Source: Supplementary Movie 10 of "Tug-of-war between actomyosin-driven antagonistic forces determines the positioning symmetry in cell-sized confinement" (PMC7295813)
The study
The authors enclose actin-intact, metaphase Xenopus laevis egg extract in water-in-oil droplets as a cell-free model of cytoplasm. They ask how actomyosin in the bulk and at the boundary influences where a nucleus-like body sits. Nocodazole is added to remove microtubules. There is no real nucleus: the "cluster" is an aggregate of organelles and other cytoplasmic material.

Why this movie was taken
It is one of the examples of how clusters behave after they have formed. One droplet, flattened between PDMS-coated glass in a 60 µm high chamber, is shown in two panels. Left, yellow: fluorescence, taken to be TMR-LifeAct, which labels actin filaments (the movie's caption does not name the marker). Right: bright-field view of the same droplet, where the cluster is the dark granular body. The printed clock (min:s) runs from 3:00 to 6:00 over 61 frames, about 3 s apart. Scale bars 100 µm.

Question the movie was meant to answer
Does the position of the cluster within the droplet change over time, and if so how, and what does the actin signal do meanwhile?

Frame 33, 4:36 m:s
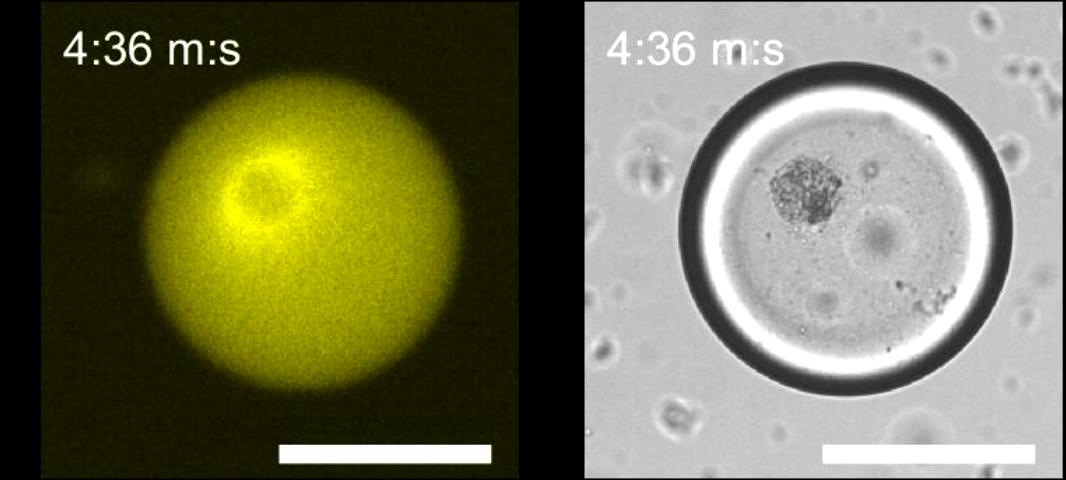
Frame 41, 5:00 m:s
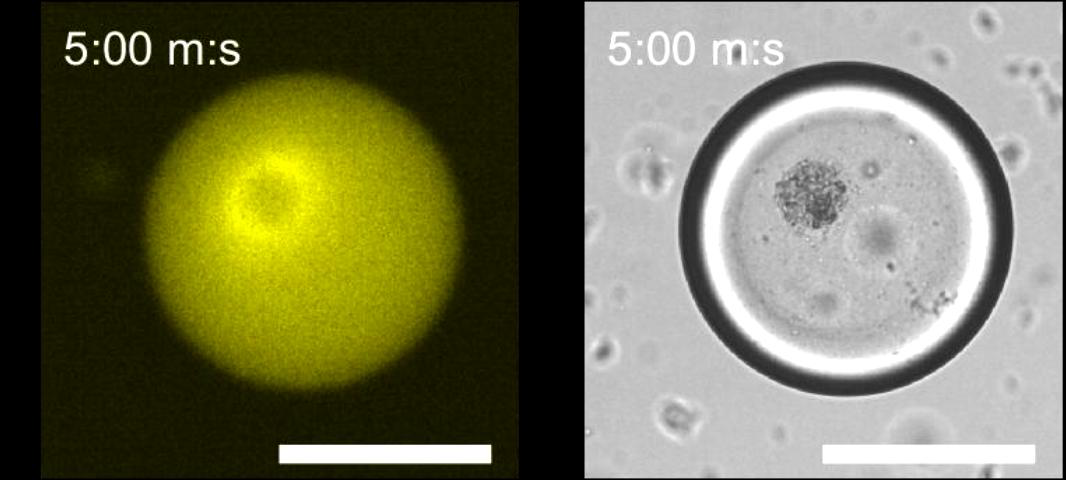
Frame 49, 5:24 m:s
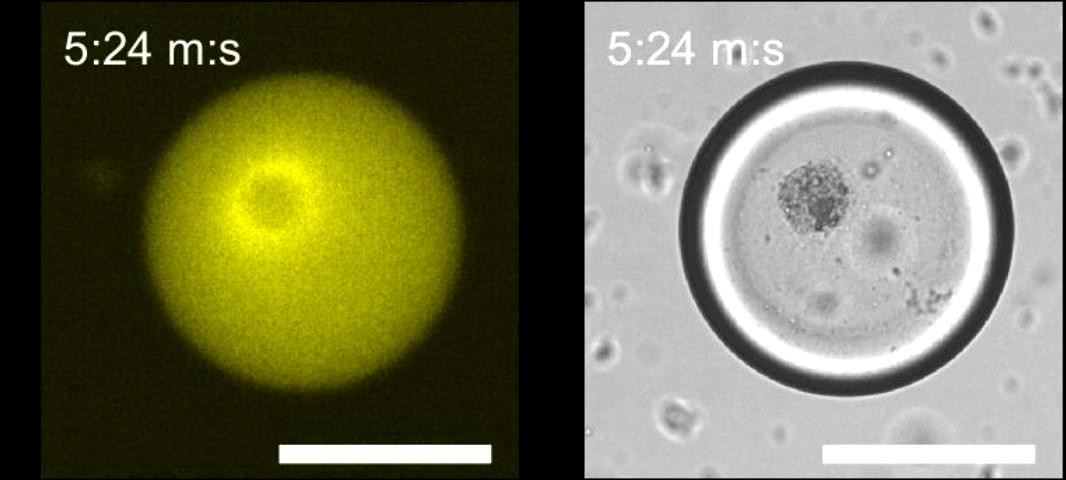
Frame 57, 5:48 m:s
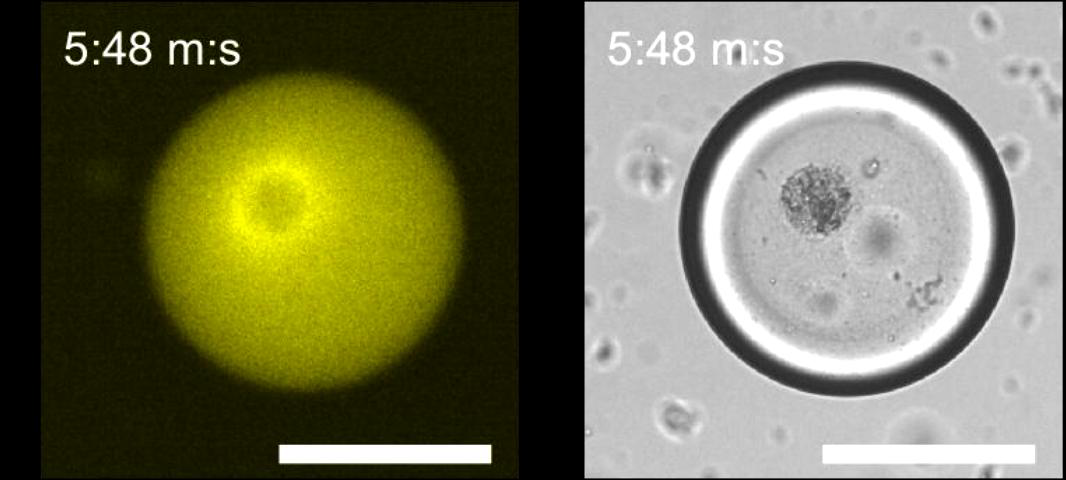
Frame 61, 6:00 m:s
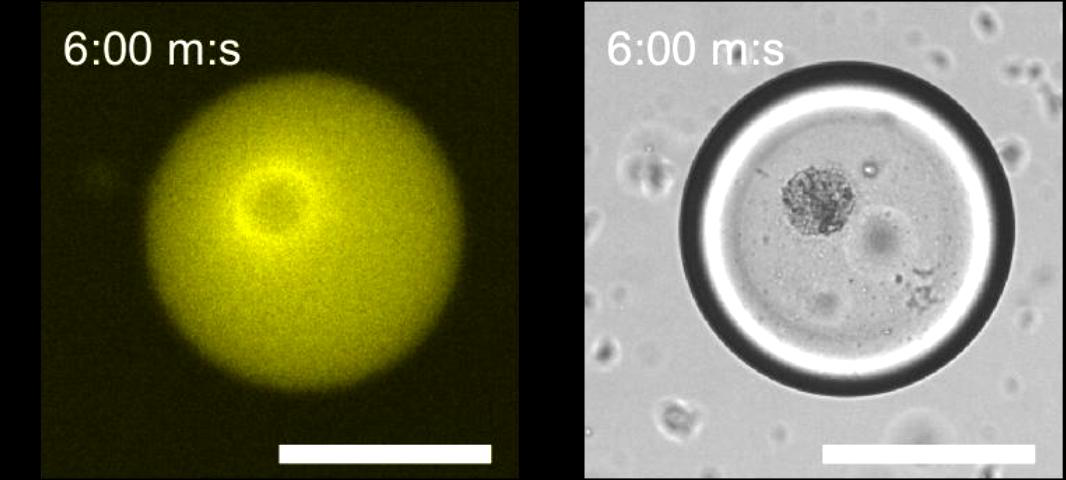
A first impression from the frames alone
A dark granule seems to leave the inner face of the cluster and travel outward against the converging stream. Seen: from about 4:51 to 5:06 a small dark granule appears at, then just beyond, the inner edge of the organelle mass. In later sampled frames (5:12, 5:24, 5:27, 5:39) a similar granule sits progressively farther away, about 20 µm in total, and it is nearly stationary from 5:39 to 5:54. The notes describe a different granule that moves inward and do not mention this one. Established: a gel contracting inside a closed droplet must be matched by cytosol flowing the other way, and filament turnover can free trapped particles. Inference: the cluster may release material as well as collect it, with a granule slipping out where the gel disassembles and riding the return flow. The alternatives are a granule passing at another depth that only overlaps the cluster edge in projection, or a link between different particles in sparsely sampled frames.

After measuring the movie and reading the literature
One granule drifts away from the cluster
In one droplet of frog egg cytoplasm whose actin gathers material into a clump, one small dark granule waits beside the clump for about half a minute and then moves some 26 micrometres away from it, but the film shows neither that it had been part of the clump nor what carried it.

Actomyosin in these droplets contracts and sweeps organelles into a cluster. The first reader saw one granule apparently going the other way. That motion is real, for 1 granule in 1 droplet. It can be followed in every frame from 29 to 61. For about 30 s it sits about 5 µm outside the dark edge; from frame 39 it moves 22 µm in 45 s, 14 of 15 steps outward, then nearly stalls. Drift, repeated frames and mistaken identity do not explain it.

The two further steps, release from the cluster and transport by returning cytosol, are untested. Depth, a fluid marker and actin speckles would be needed, and this movie has none of them.

Release is the weaker. A nub at the edge in frame 26 and a splitting spot at frames 40-41 are suggestive, but the granule is first resolved outside the edge and gains contrast over frames 29-39, as a particle coming into focus would. In a 60 µm deep chamber a neighbour at another depth is the simpler reading.

Return flow is possible. Two other dark granules in the droplet move outward: one turns at about frame 39, about 50 µm away, and one crosses about 20 µm between frames 19 and 28. They show that outward motion does not need a start at the cluster. But these are 3 hand-picked granules. Automated outward segments are 3 of 52 against 1.8 in shuffled frames, and two of the three are the same granule. Granule B is as smooth as gel-borne tracers. The granule's own jitter (0.79 µm) exceeds the inward tracks, mostly 0.24-0.57 µm, but two of those reach 0.68-0.69, and while waiting it was 0.55. Gel recoil or pushing by the cluster stay open.

No repeat was found in 2 testable movies. Movie 1 shows convergence only. In Movie 12 a granule goes in and out, but together with the oscillating cluster, so I withdraw it as a repeat.

The parts of the source paper that I read show one converging organelle field (Fig. 1g) and plot only cluster position for Movie 10 (Fig. 2c-e); Figs 3 and 5-7 and the supplementary figure pages were not opened. An eLife 2020 study already models cytosol passing around the aggregate and returning. What remains is one visible candidate for an expected counter-flow, of modest interest. Tracer beads at known depth with a cytosol marker would decide it.

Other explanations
Two separate questions.
CARRIER. Return flow of cytosol about 45%. Local gel recoil or relaxation about 20% (fits smooth B; many tracers do not reverse). Push by the advancing cluster about 15% (granule 0.5 µm/s, cluster roughly 0.1 µm/s; Movie 12 granules swing with the cluster). Other or unresolved, including actin-driven self-propulsion, about 15%. Wrong linking, drift or Brownian motion together about 5%: isolated spot every 3 s; Brownian from jitter gives about 5 µm rms in 45 s against 22 (inference).
ORIGIN. Never part of the cluster, a neighbour or a particle at another depth coming into focus: about 88%. For: first resolved already outside the dark edge; contrast rises through frames 29-39. Released from the cluster: about 12%. For: a dark nub touches the edge at f26 where the granule is next seen; at f40-41 the spot lengthens and splits, a faint remnant staying at (825,234) until about f53. The split could equally be two overlapping objects.

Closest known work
PMC7173961 (eLife 2020; passages opened): same kind of extract droplet with an aggregate. Its two-phase model has cytosol escaping around the aggregate and returning near the droplet boundary; network flow is measured, fluid flow simulated, and particles are described as swept into the aggregate. Left as new: one visible granule moving out from beside the aggregate, carrier untested; its path is in the droplet interior in projection, not shown to be near a boundary. Abstracts or openings only: PMC6018151 (contracting poroelastic actomyosin sheets generate fluid flow), PMC7759381 (outward organelle and actin co-movement with asters), PMC10403238 (advective transport in actomyosin-microtubule composites).

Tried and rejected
Linking with a 5 px radius missed the granule; 8 px finds it as two segments, f32-48 and f49-61. A check's cluster centres were corrupted by the scale bar and its counts discarded (redone). The cluster centroid in a check jumps at about f34-40 and was not used for speed. No actin wave timed to the departure was resolved; part of the fluorescence is saturated. Movie 12 as a repeat: rejected, because granule and cluster move together. Jitter as proof of detachment: rejected, because ranges nearly touch and the waiting phase is not distinct.

